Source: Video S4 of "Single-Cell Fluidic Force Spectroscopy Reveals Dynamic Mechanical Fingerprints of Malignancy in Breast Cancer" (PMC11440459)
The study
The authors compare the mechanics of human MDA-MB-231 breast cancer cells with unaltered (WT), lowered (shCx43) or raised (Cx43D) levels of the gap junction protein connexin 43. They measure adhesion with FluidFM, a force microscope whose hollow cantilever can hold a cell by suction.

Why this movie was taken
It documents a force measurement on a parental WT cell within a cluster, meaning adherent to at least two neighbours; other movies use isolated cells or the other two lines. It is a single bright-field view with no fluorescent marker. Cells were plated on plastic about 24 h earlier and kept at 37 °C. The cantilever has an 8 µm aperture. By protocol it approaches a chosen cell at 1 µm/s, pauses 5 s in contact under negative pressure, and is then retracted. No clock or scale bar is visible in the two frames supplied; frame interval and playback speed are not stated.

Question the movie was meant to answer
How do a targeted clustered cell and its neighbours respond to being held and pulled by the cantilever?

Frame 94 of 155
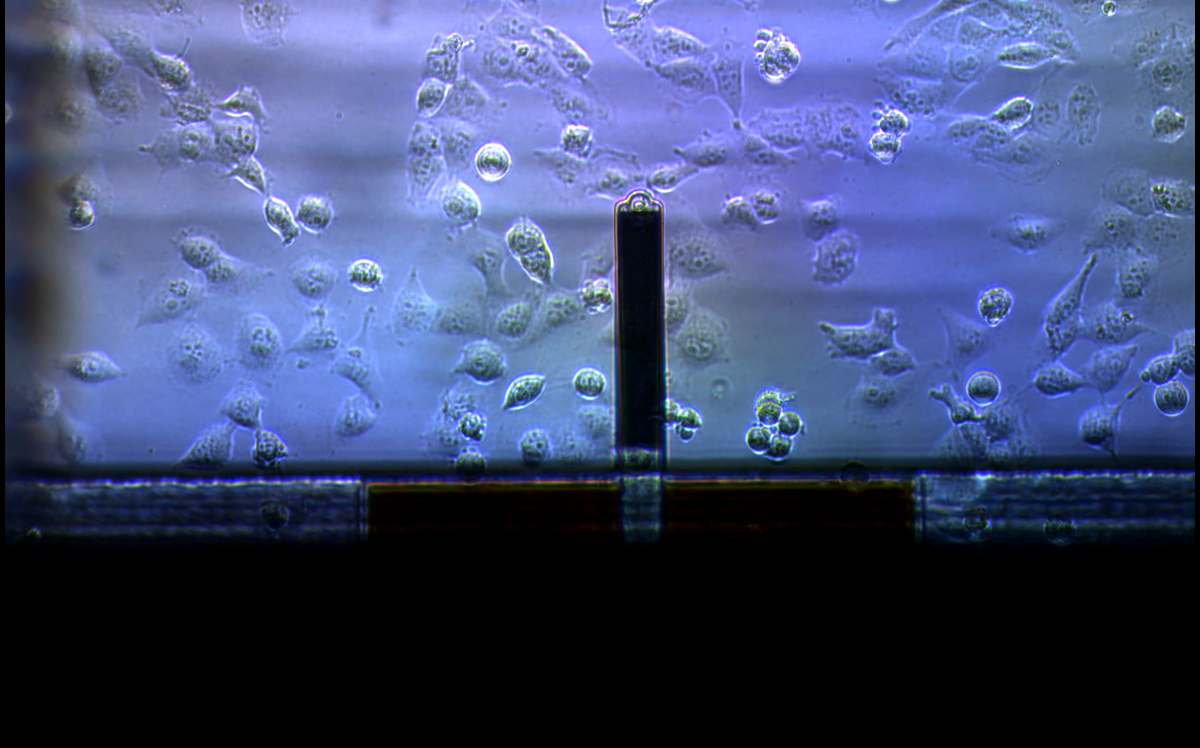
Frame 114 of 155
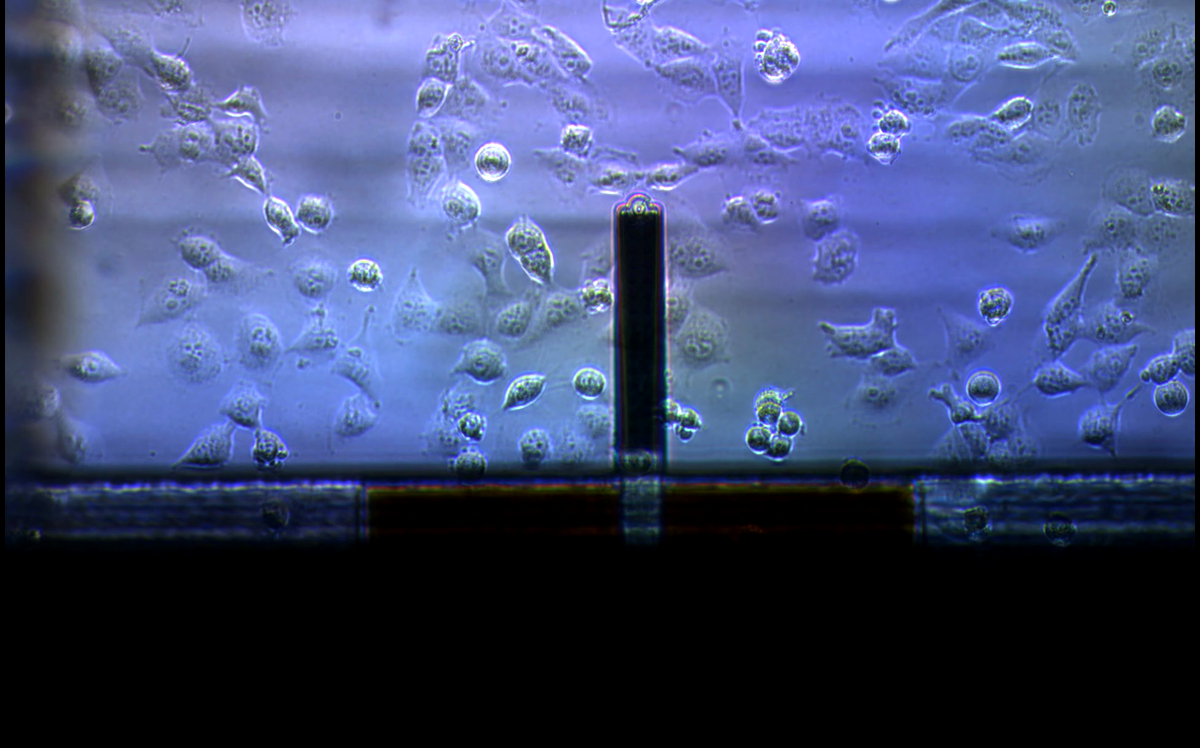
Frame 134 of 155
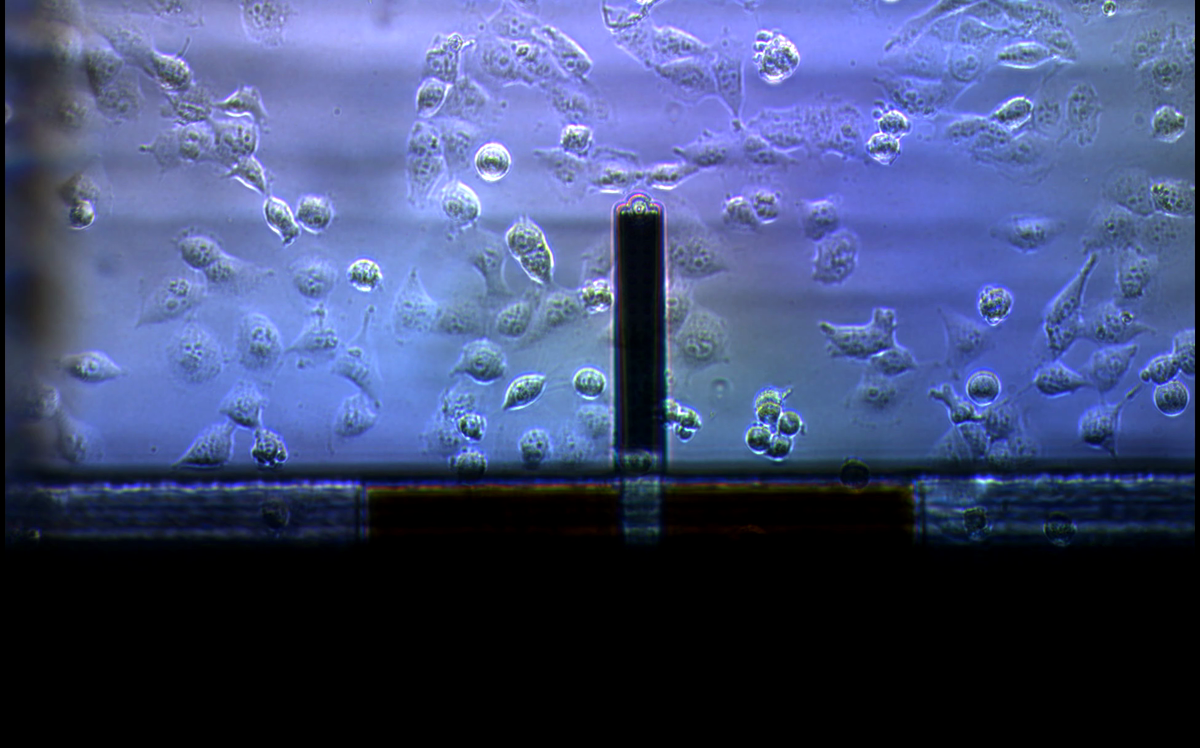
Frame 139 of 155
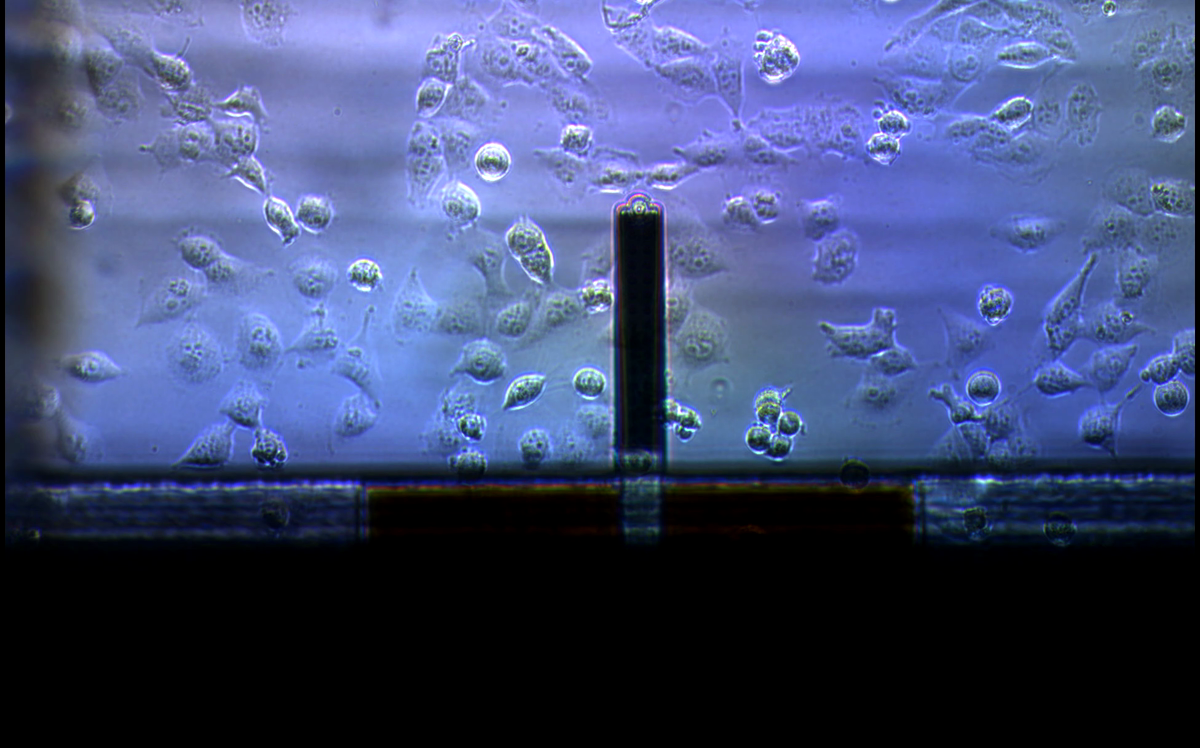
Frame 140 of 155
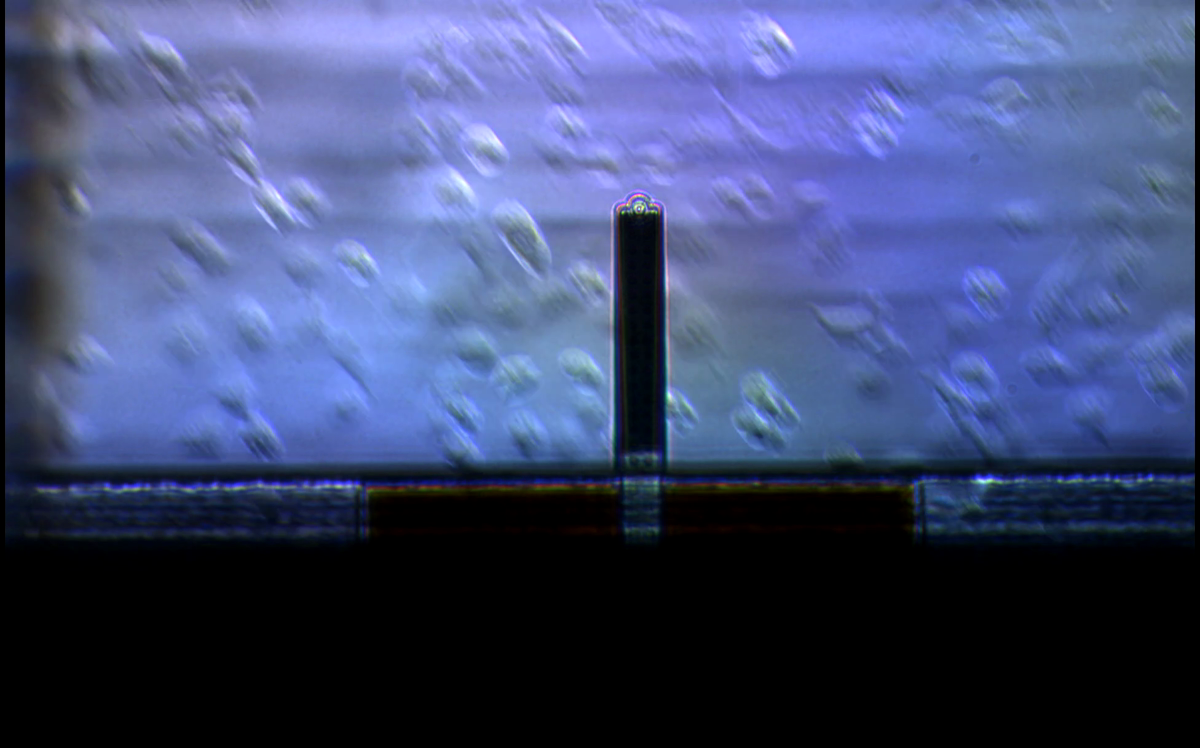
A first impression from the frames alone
Neighbours of the pulled cell snap back from it instead of being dragged along, then creep. Frames: after a long still hold, the flat cell's near margin starts to move away from the tip within about two frames of the lever's first change. It retreats fast until about frame 104, then creeps. The elongated cell follows later and by less. Both become compact and bright-edged, and no inward drag is seen first. Inference: the contacts carried resting tension and parted early in the lift, so the freed edges relaxed viscoelastically. An active calcium- or Rho-triggered contraction, or release from compression under the lever, could look similar. The two phases and the lack of a toward-the-probe phase are notable for a line with little E-cadherin (established knowledge).

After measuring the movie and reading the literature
Neighbours are tugged first, then pull back
In one movie, when a breast cancer cell is pulled off the dish, both cells in front of it are first drawn slightly towards it and then draw back and become compact, so the reported absence of inward drag is wrong.

No test here can show the cause: there is no force trace, junction marker, inhibitor or no-suction control, and the nearest control speaks against a contact-only account. What follows is one pulling event with two front neighbours.

The first reader saw two cells in front of the probe retreat at once when a clustered cancer cell was lifted, with no sign of being dragged, and read this as tense contacts parting early.

The retreat is real in 2 of 2 front neighbours. Before the probe arrives, the target lies against a flat cell and an elongated cell. The lever moves during frames 89-103. The flat cell's near edge retreats from frame 90, the elongated cell's from about 92, by 7.7 and 5.3 pixels in all. Fast retreat gives way to creep. The compact shape survives after the lever leaves.

The central claim fails. The texture inside the flat cell moves towards the target by 1.5-1.8 pixels, peaking at frame 96, and then reverses. The elongated cell moves 0.2-0.35 pixels inward and reverses at about frame 92. Controls stay at 0.07 or below. The elongated cell's shift is small, and the flat cell's texture deforms while it is tracked.

I read this as loading followed by release, at about 60%. It agrees with the 'multiple rupture events' in the paper and with monolayer detachment elsewhere. Several measurements do not fit neatly. The flat cell's body ends up displaced sideways rather than outward. Two visible rear cells barely move. The fast phase ends when the lever stops, so its timing is not a material constant. The flat edge was already creeping during the hold.

Other movies give weak support. In the shCx43 cluster, 1 of 2 trackable neighbours goes inward and then away, slowly and without an identifiable lift time. In the Cx43D cluster the front neighbours hardly move, and a shift in a lower-left cell is unresolved. In a single-cell Cx43D movie, a cell some 30 pixels away with no clear contact retreats by 2-2.4 pixels. Two further movies were not testable.

Figure 2b shows the before and after shapes of these neighbours without remark; no passage read tracks them. The supplement was read as text; its schematic Figure S3 was not viewed. The result is a modest correction: neighbours can be deformed before they pull back during a cluster measurement.

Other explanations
1. Immediate parting and recoil with no drag (first reader), about 5%: against it, inward motion of the body in 2 of 2 front neighbours; for it, their margins show no inward step.
2. Active contraction set off by the pull as the main cause, about 20%; a contribution to the late creep is quite possible. For: slow creep, rounding, and the S3 cell without clear contact. Against: onset within 1-3 frames of lift and the inward phase. Not testable without inhibitors or calcium.
3. Release from compression or suction, about 5%: neighbours look nearly unchanged between no lever (27) and lever down (36); but a 1.2 px margin creep in the hold leaves some effect of contact.
4. Optical effect of the rising lever, about 5%: the final shape persists without it. It could still add to the 0.2-0.35 px shift of the elongated cell; the flat cell's shift is similar in red and blue.
5. Fluid flow or a thin unseen tether, about 5% here: neighbouring debris and cells stay still (integer-pixel tracking), but either could explain S3.

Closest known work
Nearest paper opened (passages only): PMC5385528, FluidFM detachment of endothelial cells and fibroblasts from monolayers, with supplementary videos and stepwise rupture of substrate and cell-cell contacts in force curves. Same: assay and loading-then-rupture idea. Left as new: frame-by-frame motion of the neighbours, one event, in MDA-MB-231; I did not see its videos, so the same motion may be there.
PMC12996985 (passages opened): FluidFM detachment of a cell from a monolayer beneath; remaining anchor points noted; no neighbour motion in the passages seen.
Search results only, not opened: PMC10366990 (laser-cut recoil in fly embryos), PMC4559901 (stress-fibre retraction after laser cutting), PMC4812326 (cantilever probing of stress fibres), PMC10103301 (FluidFM pulling with traction mapping of single cells).

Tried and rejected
Drift and focus: controls still. Keyframe jumps every 12 frames: field-wide in all movies. Lever shadow as cause of the final shape: rejected by frames 143-155. The fast exponential as a material time constant: rejected, it ends with lever motion. Margins at x=655 and x=596 not used where the ridge jumped line. Blue-channel track of the left nuclear patch lost after frame 94. S6 lower-left feature left unresolved. S3 as a clean negative control: rejected. A check gave no output and was rerun as 35.

